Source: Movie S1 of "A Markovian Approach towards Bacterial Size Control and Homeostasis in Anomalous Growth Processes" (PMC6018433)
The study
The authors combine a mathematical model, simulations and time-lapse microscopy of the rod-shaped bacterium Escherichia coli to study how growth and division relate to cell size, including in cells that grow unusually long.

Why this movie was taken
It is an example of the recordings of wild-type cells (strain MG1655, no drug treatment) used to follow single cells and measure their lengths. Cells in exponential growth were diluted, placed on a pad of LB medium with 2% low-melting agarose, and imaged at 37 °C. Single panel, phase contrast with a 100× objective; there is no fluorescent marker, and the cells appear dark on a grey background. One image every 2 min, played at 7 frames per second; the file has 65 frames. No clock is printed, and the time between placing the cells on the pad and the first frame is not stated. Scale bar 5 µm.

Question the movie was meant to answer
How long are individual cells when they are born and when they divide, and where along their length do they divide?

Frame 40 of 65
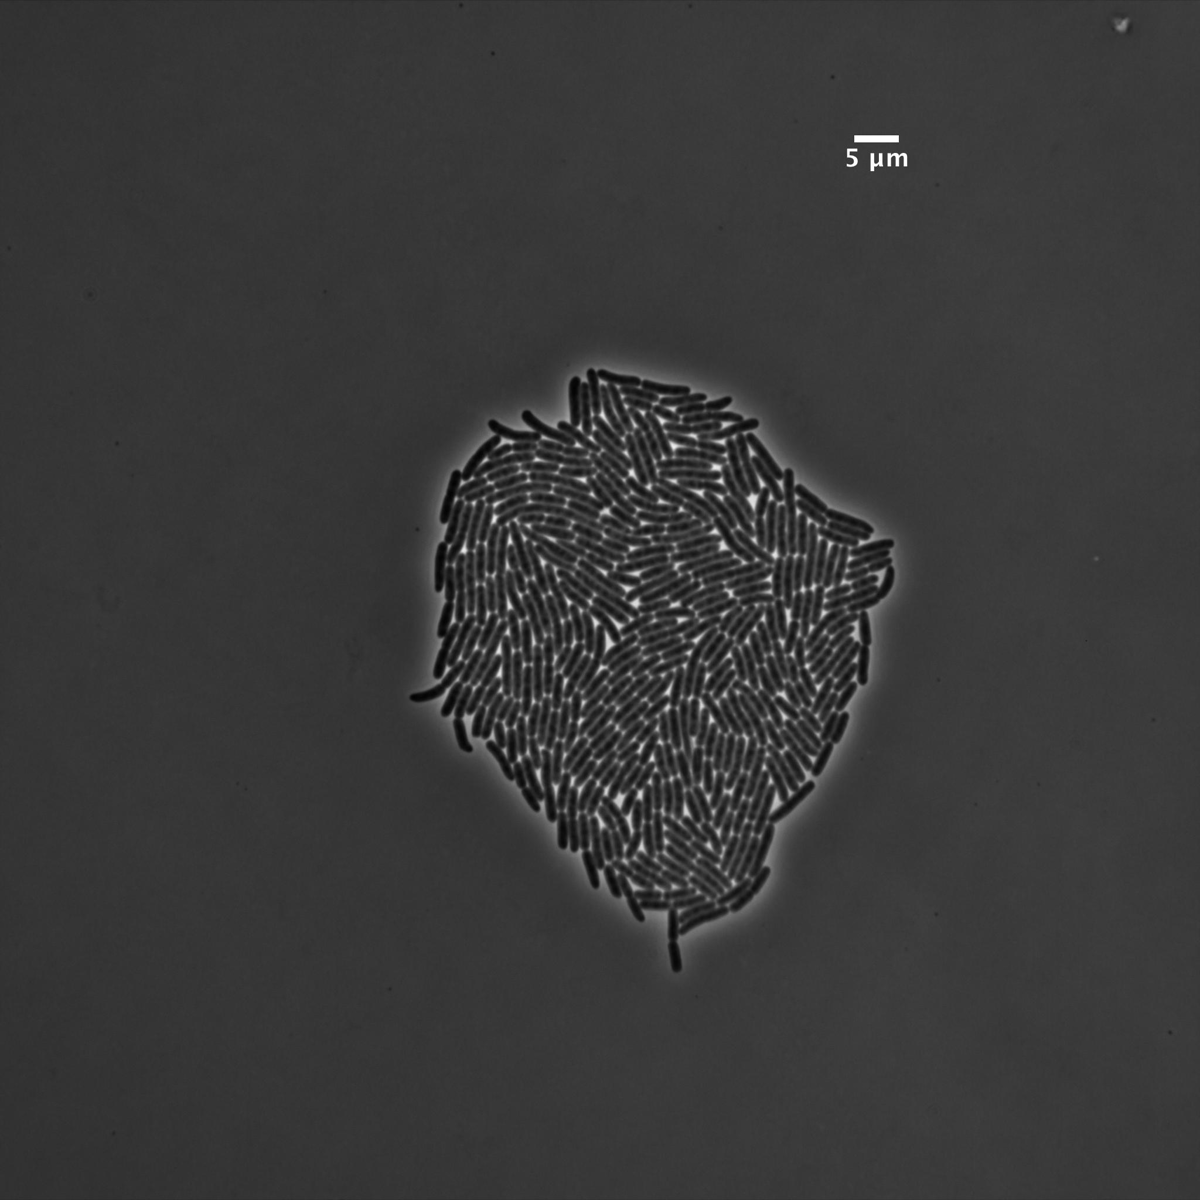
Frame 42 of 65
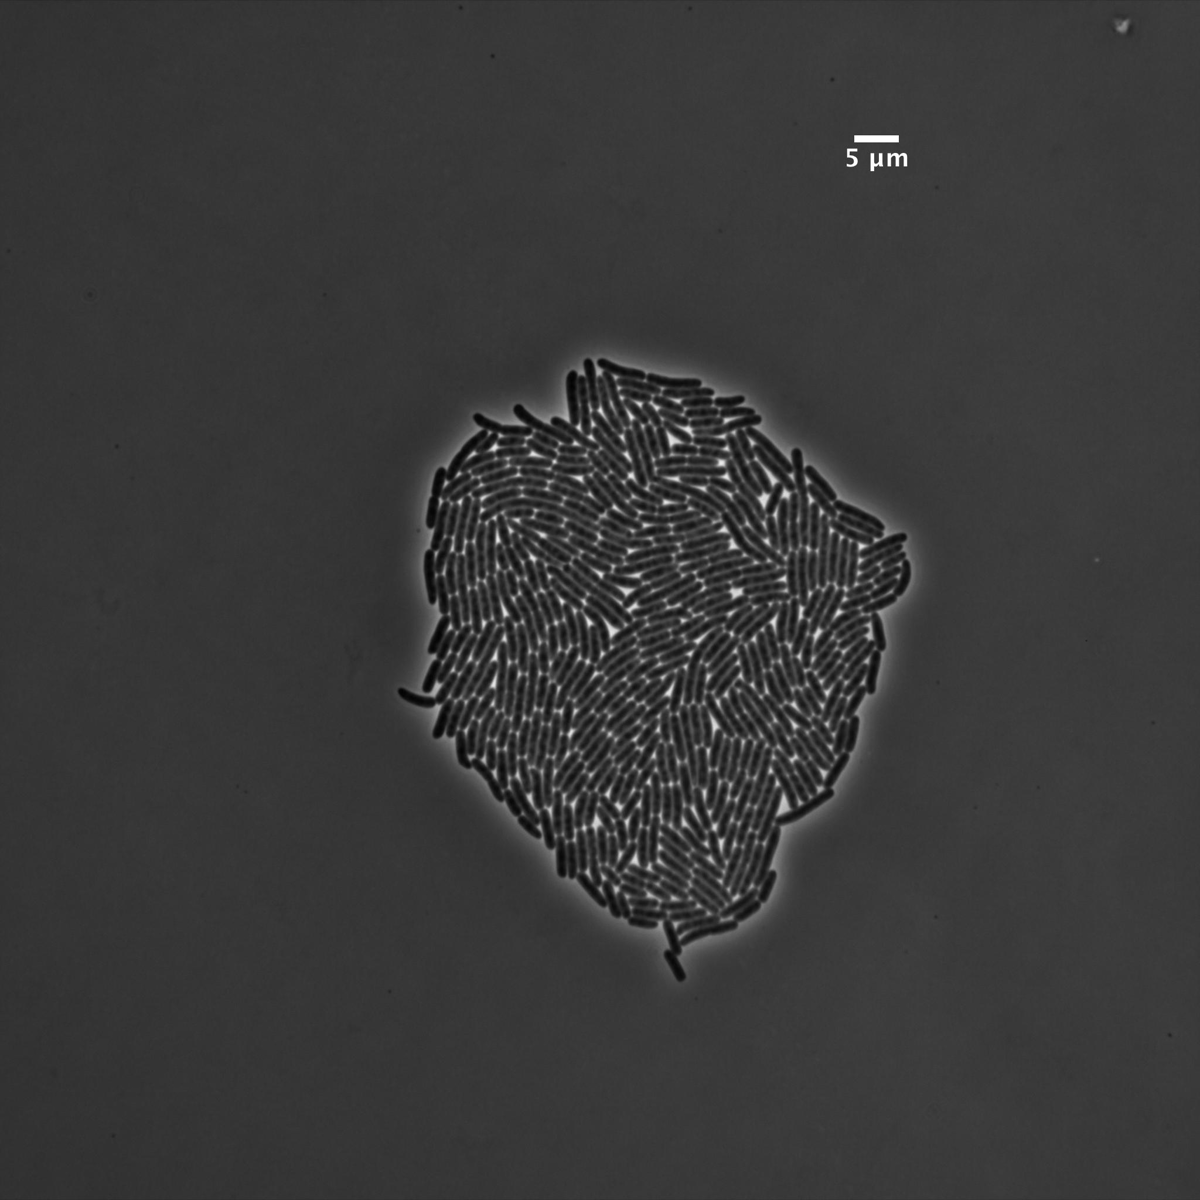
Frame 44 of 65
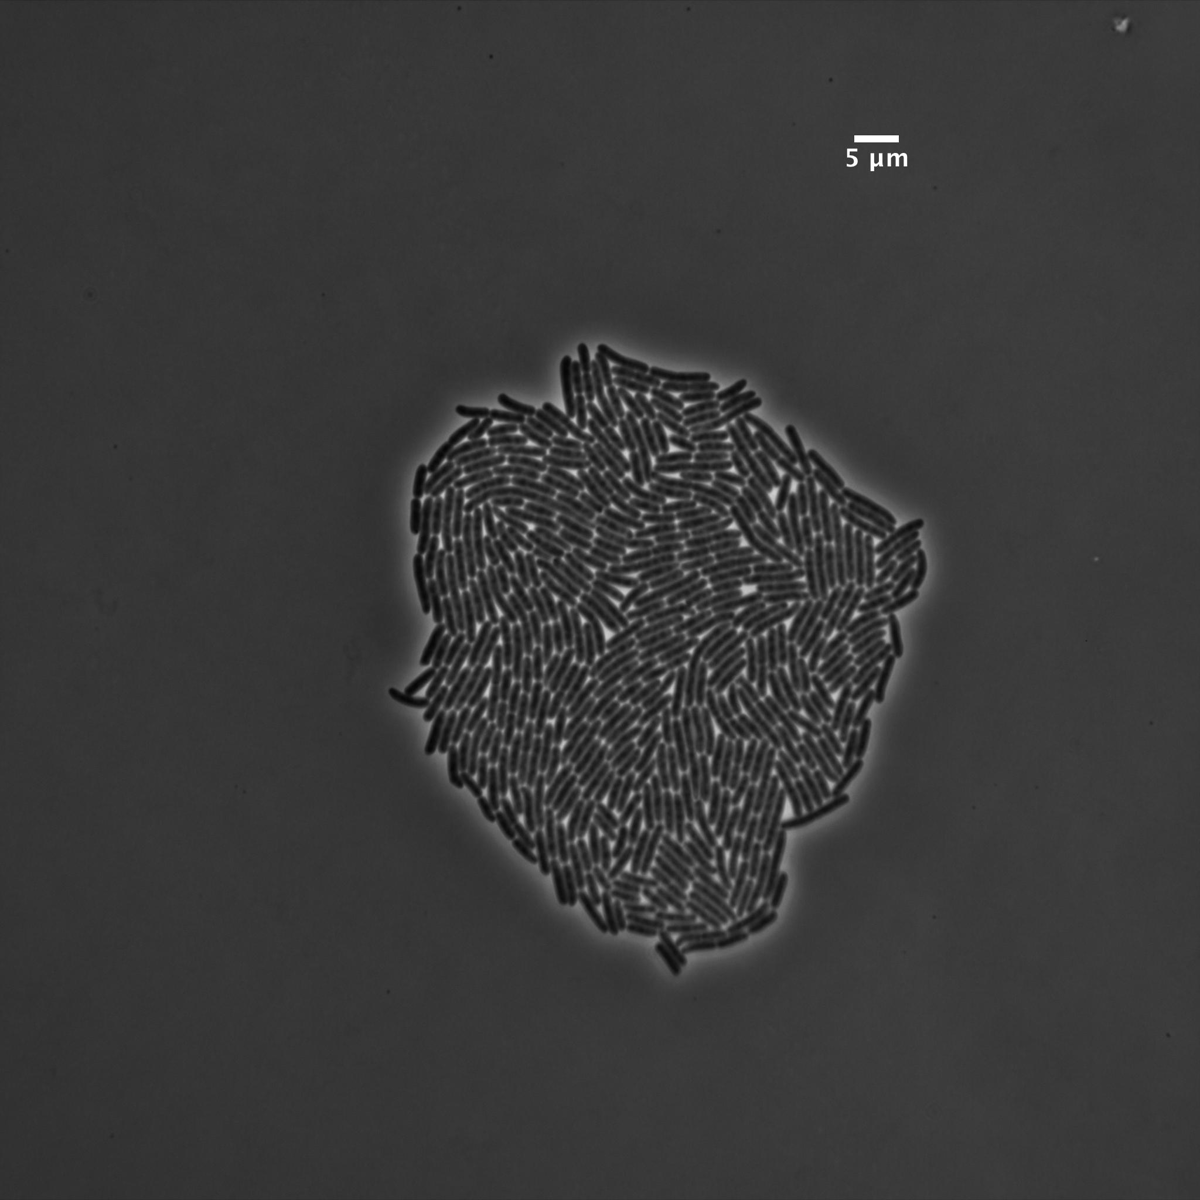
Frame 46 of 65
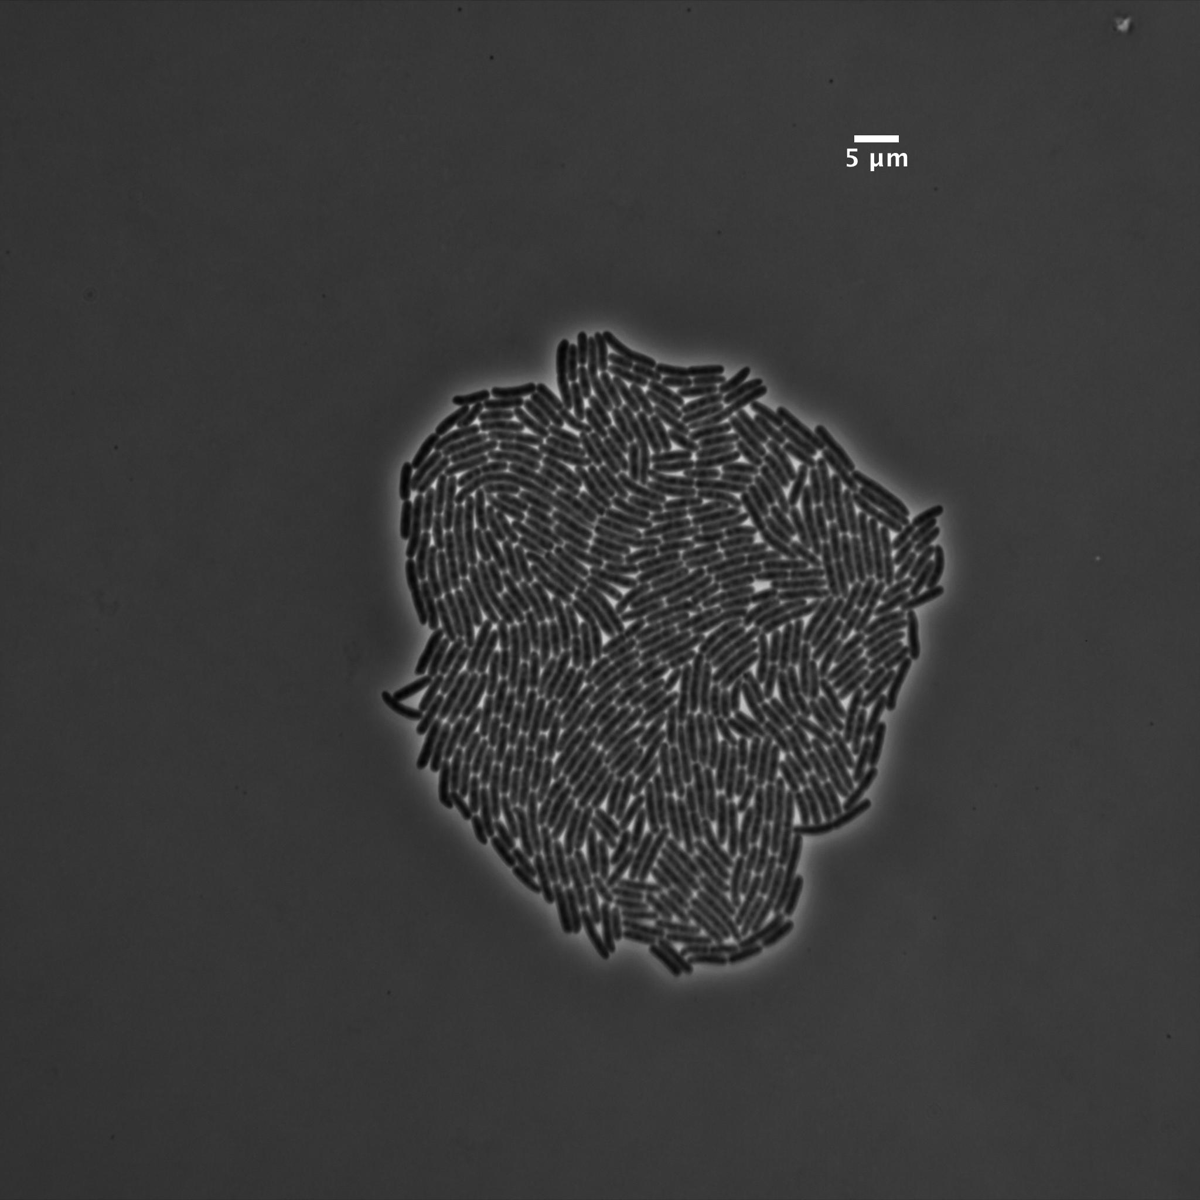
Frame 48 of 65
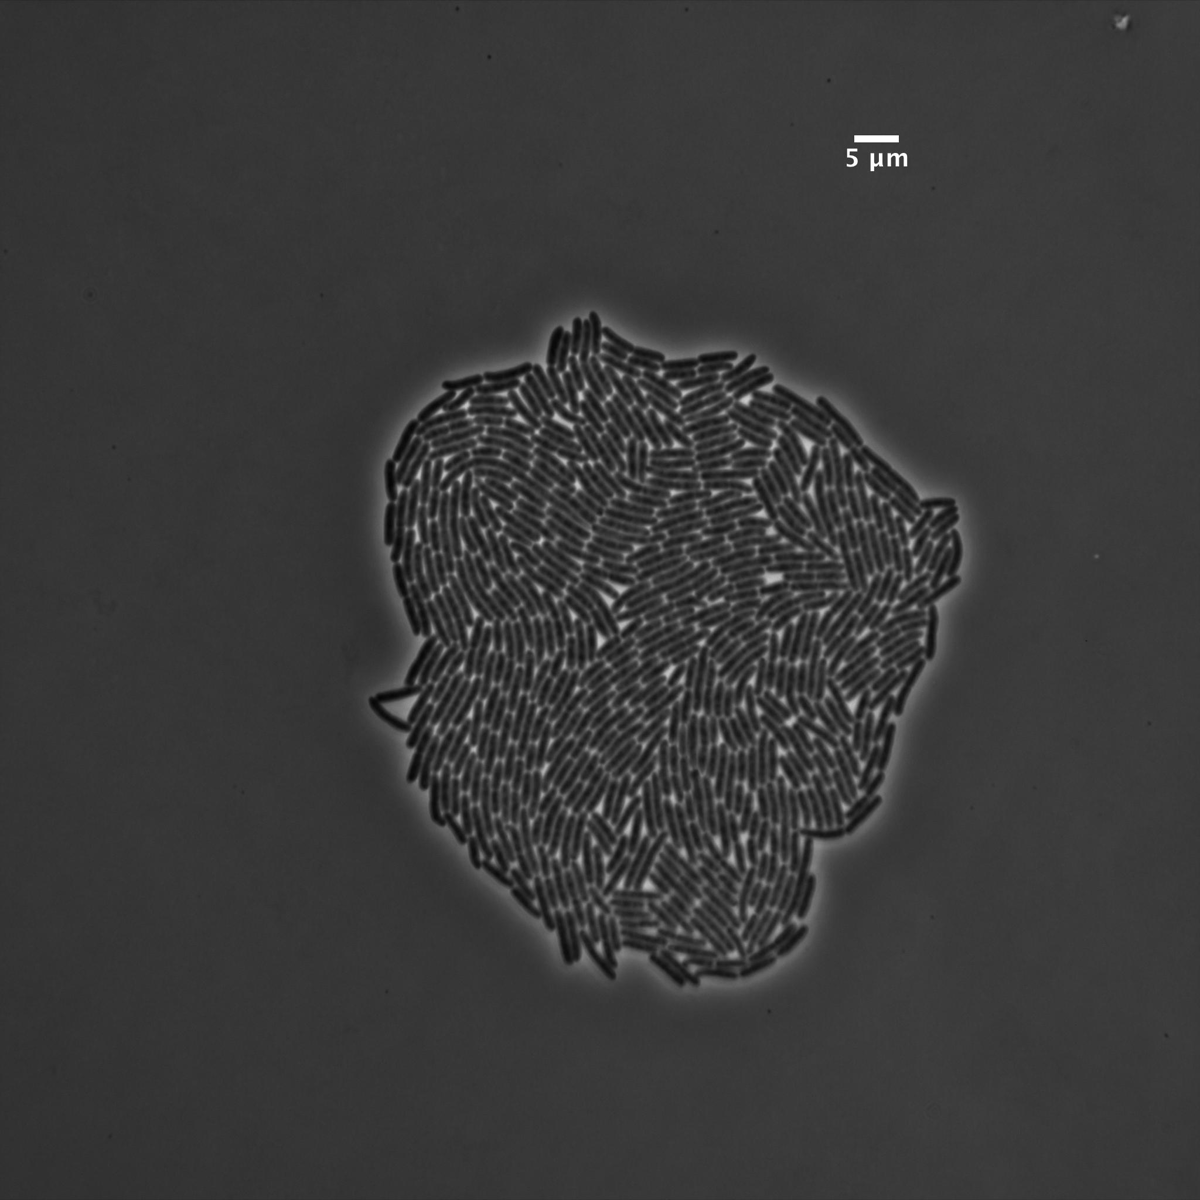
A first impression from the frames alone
A comet-like (+1/2) orientation defect moves away from a central three-fold junction faster than colony dilation alone predicts. Frames show rods arching around a core on the upper left, and a triangular junction near the centre, probably a -1/2 defect. Both can be followed across the contact sheets. By rough reading their separation grows from about 16 to about 45 µm, nearly three-fold, while colony linear size about doubles. The arch ends with its head toward the nearest margin and moves that way. From other work, growing rod monolayers behave as extensile active nematics whose +1/2 defects move head-first. Inference: there is either a self-propelled component or locally uneven expansion. Using separation avoids having to choose a colony centre, but continuity between 2-4 min samples is not proven.

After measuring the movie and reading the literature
Growing rods carry an arch-shaped defect outward
In one E. coli colony, an arch-shaped fault in the cell pattern and a three-way junction move apart faster than the colony widens, but the cells beside them separate just as much, because the rods between them point along the line and grow lengthwise.

The rods of this E. coli colony grow as a sheet and line up with their neighbours. On the upper left they arch over a point; left of centre three patches meet at a gap. Winding numbers confirm a +1/2 and a -1/2 defect. This single pair was followed in 27 of 27 frames, and its separation grows from 16.0 to 42.0 um, 2.6-fold, while the colony's linear size grows 2.09-fold. The first reader's observation is right, with one correction: the arch moves head-first in the laboratory frame but stays 7-10 um from the margin.

Does the arch drive itself through the cells? For this pair, hardly. Cells that began at the two cores end 47 um apart by optical flow and 41 um by block matching, as far as or farther than the defects. By eye, cap cells stay in the cap and tail cells in the tail. A positive control recovers a known flow to 0.03 px. This largely meets the first reader's own condition for refuting self-propulsion. Nor is the stretch exceptional: 23% of 408 random pairs of points separate by more.

The excess has a simple source. The colony extends at 0.025 per min along the cells and 0.004 across them. Rods between the two cores point along the joining line more than on 97% of random lines. The predicted stretch is 3.2-fold and the measured one 2.9-fold; over 250 random lines the two correlate at 0.75. So direction of growth explains most of the excess, though the prediction overshoots. That the column pushes the arch is inferred. Growth-made flow is also how an active nematic would propel a comet, so one colony cannot separate that from uneven expansion after two colonies merged.

Several results go against a neat story. Block matching gives 7.4 um of arch slip, not 2.7. Four of six +1/2 tracks slip past their cells at 0.10 um/min or more, so the nearly material arch is not the rule. Two of five other +1/2 tracks lack head-directed excess flow. All three -1/2 tracks slip, at 0.15-0.24 um/min, but the junction cores are spread out and can jump.

The source paper uses the movie for cell lengths; Figs 1, 4, 5 and S5, which shows this colony, contain no orientation analysis. Outward, head-first +1/2 defects in E. coli monolayers are known from PMC6180060, and unequal mobility from PMC11416667. Only the core-against-cells comparison remains, on too few defects to claim.

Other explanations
1. Self-propulsion of the arch through its cells. For: slip is forward, 2.7 um in 52 min by optical flow (0.05 of 0.59 um/min in the lab frame), or 7.4 um by block matching. For +1/2 cores in general the evidence is mixed: slips are 0.052 (this arch), 0.137, 0.032, 0.165, 0.101 and 0.268 um/min, so 4 of 6 slip at 0.10 um/min or more. Direction of the other slips along their heads was not tested. Against, for this pair: checks. As main cause here about 0.06.
2. Active-nematic propulsion in the hydrodynamic sense (arch carried by flow its own surroundings make). Not excluded and not separable here from uneven expansion after two colonies merged; it is compatible with the best explanation. The mean residual flow around +1/2 cores showed no clear return vortices, and -1/2 cores gave 0.10 um/min on a formal vector with no physical head.
3. Several successive defects: not seen for the arch (27 of 27 frames, three scales; strips); only partly excluded for the junction, whose core is spread along a domain wall and jumps.
4. Drift, focus, duplicate frames, scale: excluded.
5. Uniform dilation alone: excluded (x2.09 against x2.62).

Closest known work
PMC6180060 (opened in passages), the nearest: E. coli MG1655 monolayers, 32 colonies. Same: +/-1/2 defects, Hubble-like growth flow, +1/2 defects propelled head-first to the periphery. Differs: -1/2 'presumably' advected; +1/2 speed ~0.05 um/s as an order of magnitude from a few tracks; no core-to-cell slip in the passages read. This arch moves 0.59 um/min (0.01 um/s), mostly with its cells. Left as new: only the comparison of a core with its own cells, on one pair. 
PMC11416667 (opened in passages): growing colonies, +1/2 travel farther, -1/2 'caged'; cell motion not subtracted in the passages read. 
PMC8791053, PMC9929493, PMC6533293, PMC8963879: abstracts in search only; theory of +1/2 self-propulsion with friction, and ordering by growth flow.

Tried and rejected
Contrast 'arch material, junction slips' as a general rule: rejected after comparing 6 and 3 tracks. Block matching with a local affine fit as main tracker: likely biased where flow is non-affine; kept as a check and its adverse slip reported. Mean residual flow around all +1/2 cores: few long-lived defects and large-scale flow dominate. 'Head' projection for -1/2: no physical meaning. Unsmoothed optical flow can fit almost anything (0.98-0.99), so smoothed flow was used (0.93-0.96). One run ended without output; missing frames redone. Frame 61 area is a mask failure, so the frame-61 fill and mask were not used for ratios.

